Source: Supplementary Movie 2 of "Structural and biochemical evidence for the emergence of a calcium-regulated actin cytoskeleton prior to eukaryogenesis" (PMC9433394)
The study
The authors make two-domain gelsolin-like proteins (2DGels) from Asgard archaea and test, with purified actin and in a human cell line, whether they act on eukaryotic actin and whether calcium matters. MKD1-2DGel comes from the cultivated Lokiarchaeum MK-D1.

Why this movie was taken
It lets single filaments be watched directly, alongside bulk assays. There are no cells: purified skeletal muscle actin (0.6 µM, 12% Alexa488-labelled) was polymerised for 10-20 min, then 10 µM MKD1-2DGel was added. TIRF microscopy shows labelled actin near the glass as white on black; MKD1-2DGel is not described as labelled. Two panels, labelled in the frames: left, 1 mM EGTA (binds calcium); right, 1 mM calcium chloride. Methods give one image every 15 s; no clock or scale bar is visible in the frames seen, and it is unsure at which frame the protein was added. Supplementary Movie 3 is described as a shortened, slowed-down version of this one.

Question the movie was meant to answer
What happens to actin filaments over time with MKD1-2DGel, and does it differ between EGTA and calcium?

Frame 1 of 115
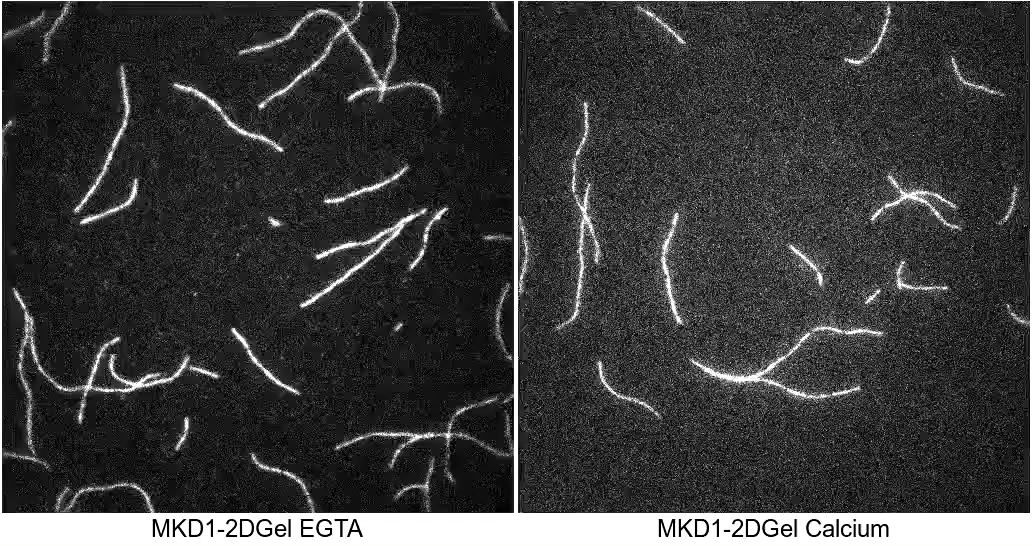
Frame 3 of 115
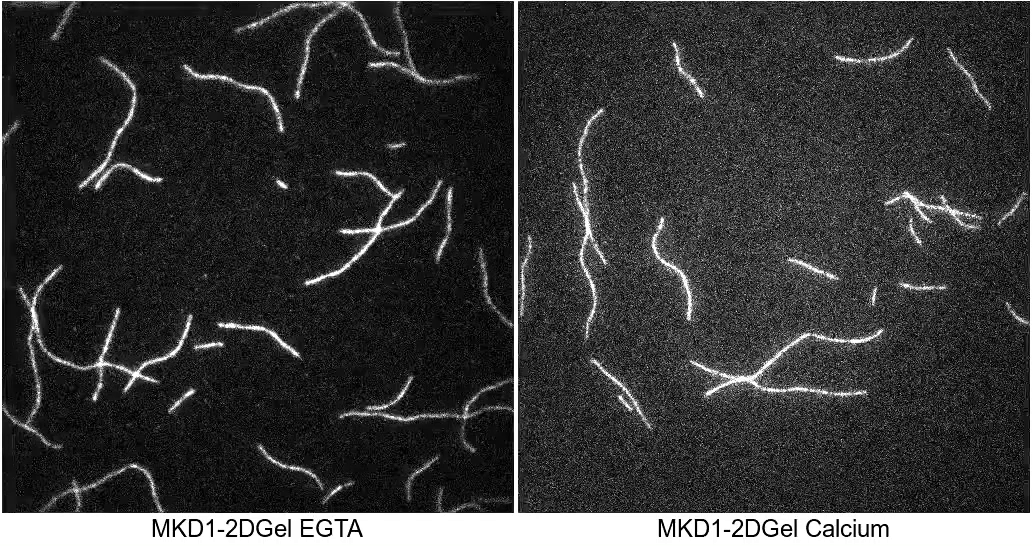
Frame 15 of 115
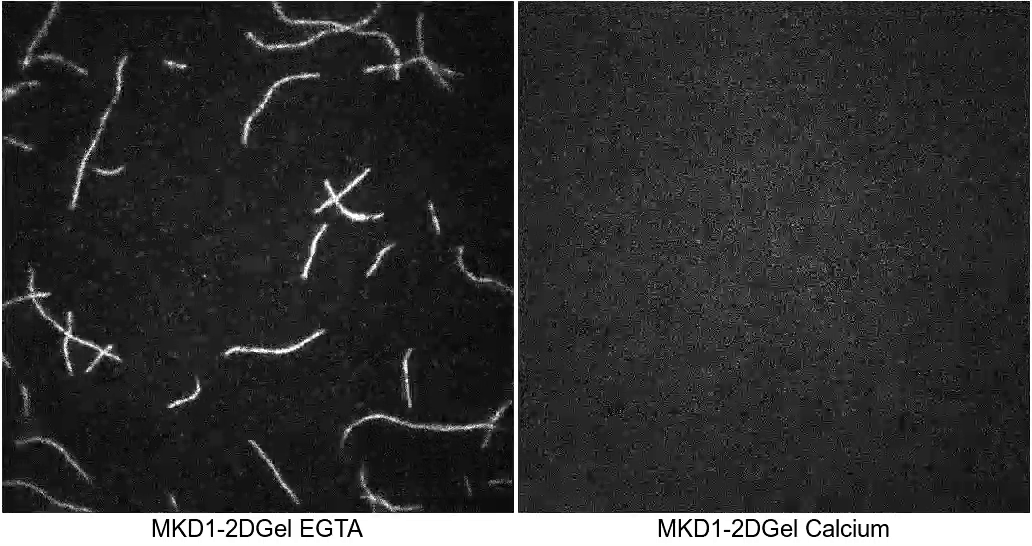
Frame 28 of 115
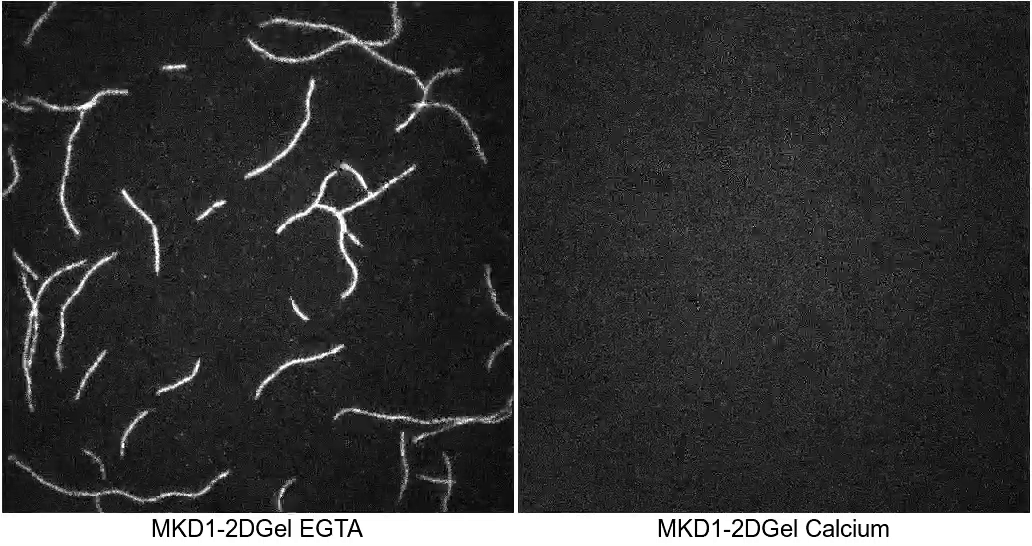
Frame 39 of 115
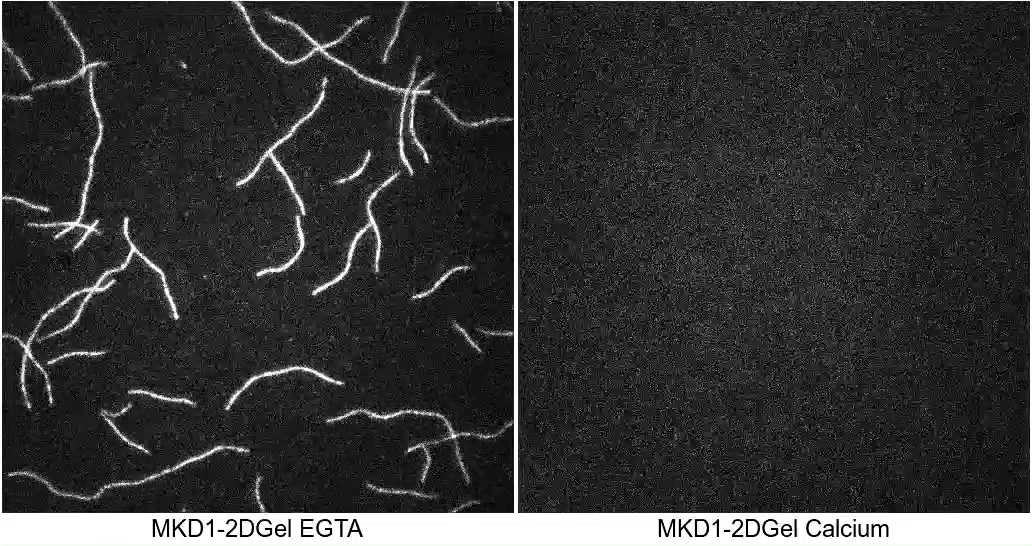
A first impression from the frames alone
In calcium, fragments vanish soon after the cutting, faster than slow end loss from capped pieces would predict. Frames: long filaments at frame 3 are dozens of short pieces at frame 7, a few specks at frame 10 and nothing at frame 14; the earlier notes saw pieces shorten and halve in number within one step. Known: gelsolin-type severing leaves the barbed end capped, and pointed ends lose subunits slowly, so capped pieces should last for minutes. Inference: MKD1-2DGel at large excess either keeps cutting below detection, strips subunits from ends, or releases short pieces from the glass. Continued cutting seems likeliest to me, but detachment of rods too short to be held is not excluded.

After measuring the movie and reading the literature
Cut actin pieces vanish within a minute
In the one calcium recording available, an Asgard archaeal gelsolin cut actin filaments into about 56 micrometre-scale pieces of which 5 were visible 30 seconds later and none clearly at 45 seconds, far faster than ordinary loss of subunits from filament ends, but this movie cannot tell whether the pieces dissolved, were ground up further or left the glass.

Not tested first: nothing here distinguishes pieces that dissolve, pieces cut below sight, and pieces that leave the glass. There is one calcium field and no repeat.

What is seen is firm. Long filaments become about 56 short pieces at 60 s, 35 at 75 s, 5 at 90 s and none clearly at 105 s; total length goes 177, 57, 8.6 um (micrometres assume the 100x lens). Three frame pairs are duplicates, and Fig. 5g confirms 15 s spacing. Artificial 0.5 um pieces added to the blank image were found 40 of 40 times, 0.3 um pieces 19 of 40. Brightness per length held, so bleaching is not the cause, though the EGTA signal also dipped about 25% early.

Slow end loss cannot explain it. Spontaneous pointed-end loss is roughly 0.1-0.3 subunits/s (derived); end loss alone would need 44-65 per second per piece.

The preference for continued cutting is only partly supported. Pieces do shorten, from mean 3.15 to 1.62 um. Uniform random cutting fits at 0 of 7 rates because it leaves too many pieces. Shrinkage alone and random removal alone also fail. Cutting plus shrinkage fits; cutting plus 60-70% random loss fits as well. Against my first reading, strongly uneven cutting matches 2 of 3 numbers, so it stays open. Loss of only the shortest rods fits in 0 of 6 settings, and 12 of 35 pieces at 75 s are under 1 um. One EGTA piece of 4.6 um stayed about 7 min, too long to test rods of 1-2 um.

Bulk data favour disassembly as the end state: in calcium most actin no longer pellets at equimolar protein, while in EGTA it does (Supp. Fig. 5). But that is after 2 h, and it does not time the loss. The flat background gives weak, uncalibrated evidence the other way.

Loki2DGel in calcium shows no loss, Heim2DGel partial loss, one field each, so the claim stays with MKD1-2DGel.

The source paper plots the disappearance and already suggests pointed-end dissociation and accelerated barbed-end dissociation after severing. Gelsolin was earlier seen to leave only tiny pieces within 30 s, with loss from view put down to detachment or faintness (PMC7948409). What is left as new is a count and a rate argument: neither slow end loss nor uniform cutting accounts for this field. It is a small addition.

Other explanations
1. Slow pointed-end loss from capped pieces: short by about two orders of magnitude. <3%.
2. Cutting below detection, alone. Uniform: fits 0 of 7 rates, about 5%. Uneven (some pieces pulverised, others spared): near fit, 2 of 3 numbers at best; about 35%. Not excluded.
3. Cutting plus fast end loss: fits; about 25%.
4. Cutting plus departure of rods: fits equally when loss is random; about 30%. For: filaments untethered, held by methylcellulose; PMC7948409 reports short-piece detachment. Against: loss of only pieces below 1 or 1.5 um fits in 0 of 6 settings, and 12 of 35 pieces at 75 s are below 1 um. In EGTA 1 of 1 short piece followed (about 29 px, 4.6 um) stayed for 29 real images, about 7 min, but it is longer than the 2.5 um median in calcium, so it does not test 1-2 um rods.
5. Bleaching, focus, display, splicing or flow wash-out: about 5% together. Focus and flow were not measured separately; surviving pieces are sharp.
Background did not rise (48 to 44-47). Freed labelled monomer might have raised it, so this leans against full disassembly, weakly, because offset and scaling are unknown.

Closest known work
Nearest: the source paper PMC9433394 (opened), same event in Fig. 5g and the end-dissociation idea; left over is only the count and rate argument.
PMC7948409 (opened): mammalian gelsolin 5 nM, high calcium, filaments held by HMM: only tiny fragments within 30 s; in motility assays filaments are lost from view, attributed to short pieces detaching or being too faint. Same sequence and ambiguity; differs in protein, tethering, phalloidin and dose.
PMC7509490 (opened): gelsolin 5 nM speeds bulk dilution disassembly about 50-fold.
PMC6876572 (opened): Srv2/CAP plus cofilin 43.9 subunits/s. PMC5736627 (opened): Mical-oxidised actin 84/s. Both show end loss of this size can occur, with other proteins.
PMC13553588 (opened by keyword): gelsolin G2G3; nothing found on fragment loss.
PMC10326068 (twinfilin): abstract only. The earlier Thor2DGel study (source ref. 5) was not found in searches and not read.

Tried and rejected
Merged crossing pieces inflated the first mean length (3.8 um) and the first simulations; redone with pieces split by ends. Split lengths share intensity equally, an approximation. My first claim (85%) that something beyond cutting is needed was lowered to 60% after uneven cutting came close. Late-frame objects in the main movie (20-66) rejected as compression noise. First quantification returned nothing, rerun. Background rise: not seen, uninformative. The 45-60 s loss (255 to 177 um) was simulated only without splitting, with a rough fit. Single-fragment tracking not possible at 15 s.

